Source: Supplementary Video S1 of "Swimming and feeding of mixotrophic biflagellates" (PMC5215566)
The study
The authors film two species of marine haptophyte, single-celled algae that both photosynthesise and capture prey, measure the water flow around them, and model how flagellar arrangement and beat pattern affect swimming, exposure to flow-sensing predators and prey capture.

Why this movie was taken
It introduces the form and movement of one species, Prymnesium polylepis, which has two long flagella and a long, slender haptonema (a thread-like structure used to catch prey) emerging from the cell front. The cell is stuck to the microscope slide, so it is not swimming freely. Single panel, greyscale light microscopy (100x DIC objective), no fluorescent marker and no treatment stated. The paper gives 1000 frames per second for this species; the movie is slowed 100 times. No clock or scale bar is visible; cells of this species average about 9 by 7 µm, the haptonema about 13.5 µm and the flagella about 28 µm long. The smaller dark specks and blurred patches are not identified.

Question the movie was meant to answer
What do the flagella and the haptonema of this species look like, and how, if at all, does each move while the cell is held in place?

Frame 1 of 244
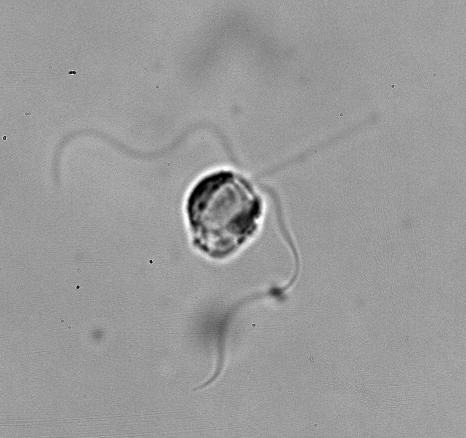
This *Prymnesium polylepis* cell is a mixotroph: it photosynthesises but also catches prey. Three appendages leave its front end. Two are flagella, which in eukaryotes generally bend because dynein motors slide the microtubule doublets of a 9+2 axoneme, sending waves along the shaft that push water. Between them the haptonema points forward; in *Chrysochromulina*, another haptophyte, it holds seven microtubules and no visible motor protein (PMC6398456), and it serves in prey contact and handling rather than propulsion. With the body stuck to the glass, thrust cannot carry the cell away, so the movie can test how each appendage moves by itself.

At this instant both flagella arch away from their shared insertion and trail back along opposite flanks, each holding more than one bend, as expected of shafts caught mid-wave, though one frame cannot prove beating. The haptonema extends almost straight and uncoiled, about one and a half cell lengths. Its faintness and that of the neighbouring flagellum suggest they lie outside the focal plane. The other flagellum crosses a dark spot midway; one frame cannot tell whether this is a particle it merely overlaps, one stuck to it, or a part of the shaft. The dark peripheral regions of the body are probably chloroplasts, and the cell outline looks intact.

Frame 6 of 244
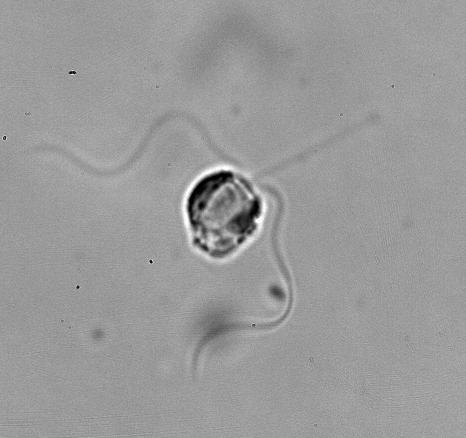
Both flagella are actively beating, sending bends from base to tip. On each flank the bends keep their general form while shifting several micrometres outward along the shaft, in roughly 5 ms if each movie frame is one recorded frame. The tips swing as the outermost bends reach them. Dynein-driven sliding, switching from one side of the axoneme to the other and spreading distally, would produce this. In smooth flagella, waves running this way push water toward the tips, here rearward along the body, so a free cell would probably be driven forward, haptonema first. Attachment holds this body in place.

The haptonema keeps its angle, length and straightness throughout, so it neither beats nor coils here, and the flow from its neighbours does not visibly bend it.

The dark spot stays put as the flagellum moves off it, so it is a separate particle, neither carried by the flagellum nor part of its shaft.

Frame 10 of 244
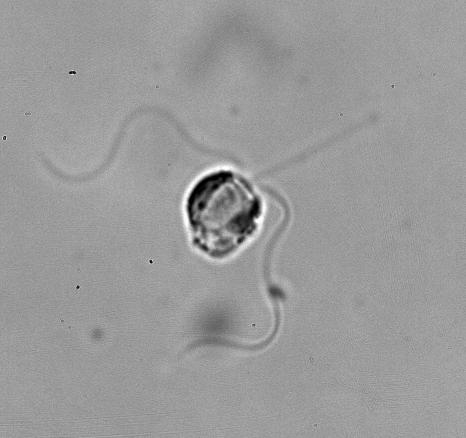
Both flagella are keeping their waves going by starting new bends near the base while older ones run off the tip. On the faint flagellum, the crest and the following trough each travel about 3 µm tipward in some 4 ms (if one movie frame is one recorded frame), so the bends propagate without stalling. The outermost bend has left the tip, and an opposite curve is forming beside the cell. On the other flagellum, the basal bend deepens as the distal bend moves on and the tip swings. This fits dynein activity that keeps switching sides near the base and then spreads distally. Bend spacing and speed suggest very roughly 50 beats per second, to be checked over a full cycle.

The flagella are not mirror images: their outward bends lie at different distances from the insertion, so they are probably out of phase. One shaft sweeps back across the stationary particle without visibly moving it, perhaps at another depth. The haptonema remains straight and still.

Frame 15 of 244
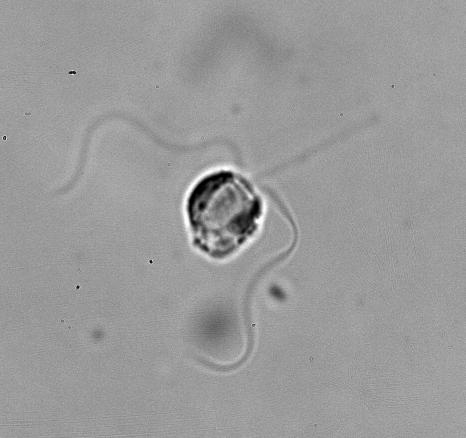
The flagella keep renewing their waves from the base, and the faint one now shows a full wavelength. Its shaft has steepened where it leaves the cell and folded over into a new outward bend, while the older one has moved about 3 µm tipward. With the two bends roughly 11 µm apart, that speed suggests about 60 beats per second if movie and recorded frames match, near the earlier estimate. Dynein activity has probably switched sides near the base while earlier bends continue outward.

On the other flagellum, the proximal bend moves 2-3 µm away from the insertion and the shaft behind it straightens. The distal bend nears the tip, which curls inward behind the body. This flagellum's proximal bend has travelled farther than its partner's new one, supporting a phase offset, though tilt could distort the comparison.

The shaft again leaves the particle in place. The haptonema stays straight despite the adjacent fold, so it shows no sign of sharing the flagellar beat.

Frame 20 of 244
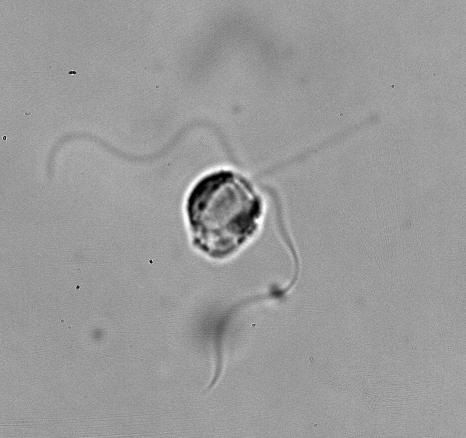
The flagella have just completed their first whole beat: both shafts are back almost at their frame-1 shapes, so one cycle takes about 19 frames, or roughly 53 beats per second if movie and recorded frames match. Within it, bends start small at the base and enlarge as they travel, so each wave is built up before it runs along the shaft. On the faint flagellum, the new proximal bend rises from a shallow shoulder to a crest standing 3-4 µm above the neighbouring trough. The older crest and trough each move nearly 4 µm tipward over 5 ms, keeping their shape, and crests now lie about 12 µm apart, a little farther than when the new one first formed. Probably dynein-driven sliding on one side accumulates near the base before its activity spreads distally.

The other flagellum's large bend moves 3-4 µm tipward, and its distal bend runs off the tip, which straightens. Near the insertion, a small outward shoulder and an opposite curve now begin the next wave. This bend is less developed than its partner's, again suggesting a phase offset. The shaft crosses the particle without displacing it or kinking visibly. The haptonema remains straight and still.

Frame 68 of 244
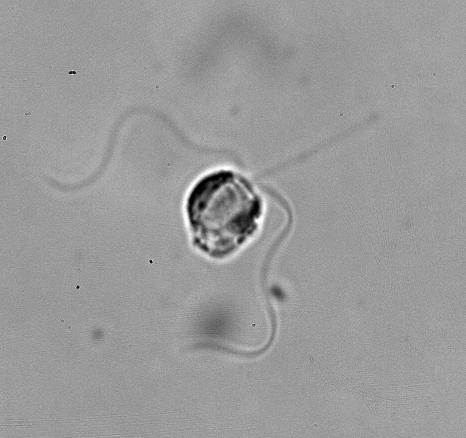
Both flagella keep a steady, repeating beat, and they stay in step at the same frequency. Each returns to nearly the same waveform after about 19 frames, so this stretch covers roughly two and a half beats, with no visible loss of bend size or wavelength. That implies a regular ATP supply to the dyneins, and the rate stays near 53 beats per second if movie and recorded frames match.

The two shafts return to their paired shapes together, so their phase offset persists; the focused flagellum's outward bends lead by about a quarter of a cycle. Equal frequency suggests coupling. In *Chlamydomonas*, a mechanical link between the flagella supports their synchrony (PMC11098555); here, connections through the base, shared flow or closely matched intrinsic rates remain possible.

The haptonema stays straight at the same angle over successive beats, so it is passive here, neither coiling nor visibly deflected. The body does not rock, consistent with firm attachment.

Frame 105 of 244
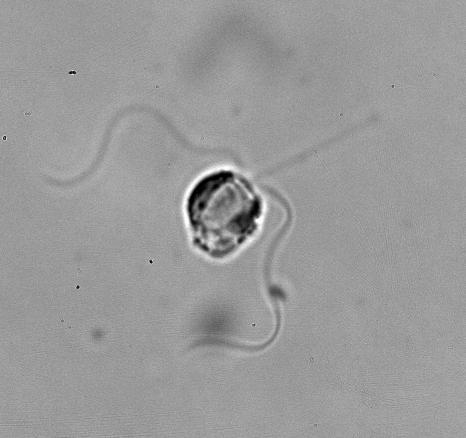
The two flagella keep beating in step after about two more cycles, with their bend size and spacing essentially unchanged, but their offset is not perfectly rigid. Both return to their starting shapes to within about one frame, the focused flagellum slightly short of it and its partner slightly past it. The focused flagellum's lead of about a quarter cycle has therefore shortened by roughly one frame, near 6% of a cycle, so each axoneme seems to keep a little freedom in its own timing.

In one beat of about 19 frames, a bend moves from near the insertion to where the bend ahead of it had been, 11-13 µm away in a straight line. That gives a wave speed of 0.6-0.7 mm/s if movie and recorded frames match, somewhat more if followed along the curved shaft. At this scale viscosity dominates, and a stroke that merely retraced itself would give no net thrust; waves running only tipward avoid this and probably drive water rearward.

The haptonema remains extended and still while the flagella sweep, so it shows no prey-handling movement.

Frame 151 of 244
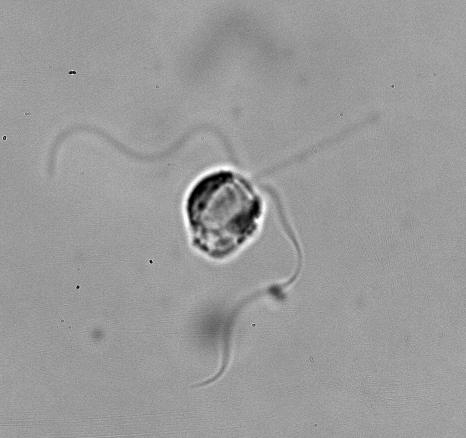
The flagella sustain the same paired beat for roughly two and a half more cycles. Over the last 19 frames both shafts run through a full wave and regain nearly the same shape, agreeing to within about one frame. New outward bends rise beside the insertion on the focused flagellum about five frames before its partner. Its lead, which had shortened by about a frame, has recovered, so the timing wanders slightly and comes back. A weak coupling that pulls the two together would do this, though small random wander would look similar and nothing here separates basal coupling from flow coupling.

Each wave rides on a steady rearward sweep of the shaft. Averaged over a beat, the focused flagellum lies roughly 130° from the haptonema's direction and its partner roughly 150°, and both shafts curve until their tips point almost straight back. On a free cell, the two sideways forces would probably largely cancel over a beat, while the thrusts along the axis add.

The haptonema stays extended and still, with no visible prey attached. Flagellar pumping probably draws water past it, so it may act as a passive collector until something touches it.

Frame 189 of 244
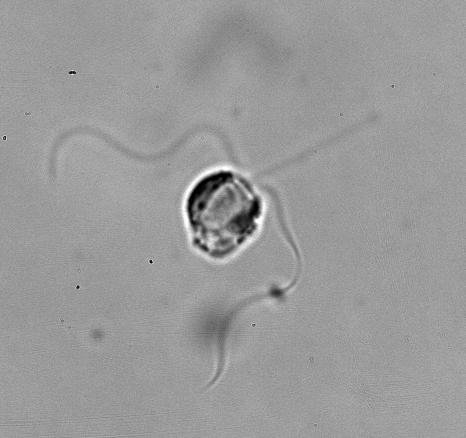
The cell sustains the same paired beat for two more cycles, about ten beats in all, with no sign of fatigue or of a switch in waveform. Both shafts return to their starting shapes every 19 frames, and only the tips differ, by less than one frame's motion. The focused flagellum still starts each outward bend about five frames before its partner. Dynein activity therefore keeps stable timing, and nothing shows the attached cell stopping or reversing its flagella, as some flagellates do after a stimulus.

The particle beside the focused flagellum and the nearby blurred patches have not drifted, so the rearward pumping inferred earlier comes from wave direction, not from seen flow. The particle is probably stuck to the glass.

The haptonema keeps its length and angle while the neighbouring flagella bend. It probably stays extended without a beat of its own, and no prey-triggered coiling or bending occurs.

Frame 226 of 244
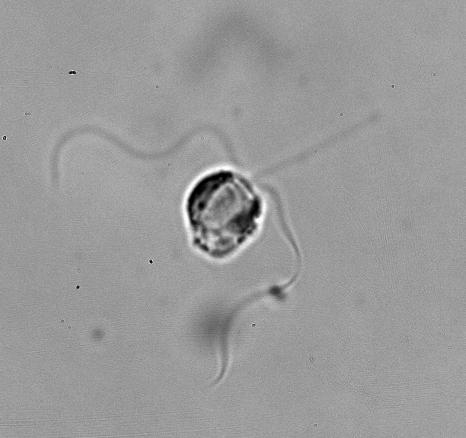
The cell keeps the same paired beat for nearly two more cycles, about twelve in all, so the flagella show a stable motor rhythm rather than a transient burst. Both shafts end about one frame short of their earlier shapes, most visibly at the tips, as expected when 37 frames cover slightly less than two beats of about 19 frames. The focused flagellum again forms its basal bend five to six frames before its partner. Its lead is now up to two frames longer than at its shortest, around frames 105 to 120, so the offset wanders by about a tenth of a cycle without either flagellum gaining a beat.

Each flagellum folds somewhat more tightly in its first few micrometres, and the bend then opens modestly as it runs tipward, while the shaft's angular swing grows from about 20° either side near the base to 45-50° toward the tip. Dynein-driven sliding probably builds curvature against the anchored base, and shaft elasticity and viscous drag shape it afterwards. Being held in place may alter this waveform compared with free swimming.

The haptonema stays straight at the same angle, probably stiff enough to resist the nearby flow; without prey contact, this movie cannot show whether it would coil or bend.

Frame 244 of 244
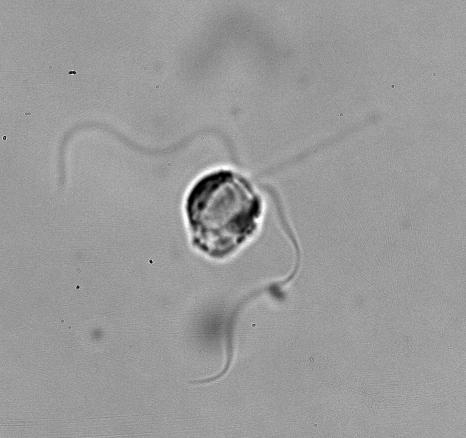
The cell completes nearly one more beat, about thirteen in all, with no change in rhythm. Over 18 frames both flagella end about one frame short of their starting shapes, most clearly at the tips, as a 19-frame cycle predicts. The focused flagellum starts its new outward bend beside the insertion first. Its partner, whose previous bend is already far out, folds five to six frames later, so the lead stays near a quarter cycle despite its small wander. Each bend runs off the free end, with no bend seen travelling back, so dynein activity probably starts only near the base here.

Both flagella therefore perform the same kind of wave, at a bounded offset. This similarity could balance sideways force and yaw in a free cell, but the attached body cannot show it.

The haptonema stays straight and still through the whole recording. The cell thus divides the work: the flagella pump, while the haptonema probably waits, extended, for prey that never visibly arrives.

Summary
The cell drives two flagella with continuous tipward bending waves while its haptonema stays extended. Bends start near the insertion, grow over the first few micrometres and run off the tips (frames 1-20). Dynein-driven sliding that switches sides near the base probably powers them. From frame 1 to 244 each flagellum makes about thirteen beats in roughly 0.24 s, if movie and recorded frames match. The beat repeats every 18.8 frames, about 53 per second, with a straight-line wave speed of 0.6-0.7 mm/s. Both flagella share this frequency, and the focused one leads by about a quarter cycle throughout, though the lead wanders by about two frames. They show no pause, reversal or lasting change in waveform.

Waves running tipward on rearward-swept shafts should push water back and drive a free cell forward, haptonema first. I infer this from wave direction, since nothing maps the flow: one small defocused speck ahead of the cell creeps only about 0.25 µm toward it, which could be random motion, and the other specks followed stay put. The firmly stuck body does not rock, and no prey contact is visible.

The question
The movie answers this clearly for the held cell. Two long flagella leave the cell front and curve back along opposite flanks, each about 27 µm long and holding between one and two wavelengths (frames 1, 15 and 68). Both beat by sending waves from base to tip, and they regain their shapes each cycle (compare frames 1, 189 and 244). The haptonema is a thin, nearly straight thread about 14 µm long, using the average cell size as scale. It neither beats nor coils: over thirteen beats it keeps its length, and its angle holds to within about one degree. The movie does not test its response to prey or flagellar motion in depth, and free swimming may differ.

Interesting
1. The flagella share a frequency but keep an offset near a quarter cycle. The focused flagellum's lead is shortest near frames 105-120, recovers by 151 and is longest near 210-225, so it wanders about a tenth of a cycle without slipping a beat. Weak coupling through basal fibres or flow could hold it; flow alone can synchronise separate *Volvox* cells (PMC4113993). Two closely matched, slightly noisy oscillators could look the same over thirteen beats. I am confident of the offset and its wander, not the cause. Longer recordings of many cells, with one flagellum removed or slowed, would test coupling.

2. The haptonema stays straight between beating flagella, with any sway at the beat rate below about 0.05 µm. Its microtubule bundle may make it stiff, or the flow there may be weak. In *Chrysochromulina*, tapping makes the haptonema coil within 5-10 ms (PMC6398456), a movement this movie is long enough to catch but does not show. I am confident it shows no visible bending, though motion in depth could be hidden. Focused imaging with tracer beads, plus calibrated flow or a micropipette, would measure stiffness.

3. Both flagella keep a steady rearward sweep under the wave, about 130° from the haptonema for the focused one and 150° for its partner. The cell may set this mean curvature separately from the beat and use it to steer; in *Chlamydomonas*, calcium affects waveform. The sweep is clear, but tilt could account for the difference and regulation is a guess. Filming free cells while changing calcium, and fitting mean curvature and wave amplitude separately, would test it.

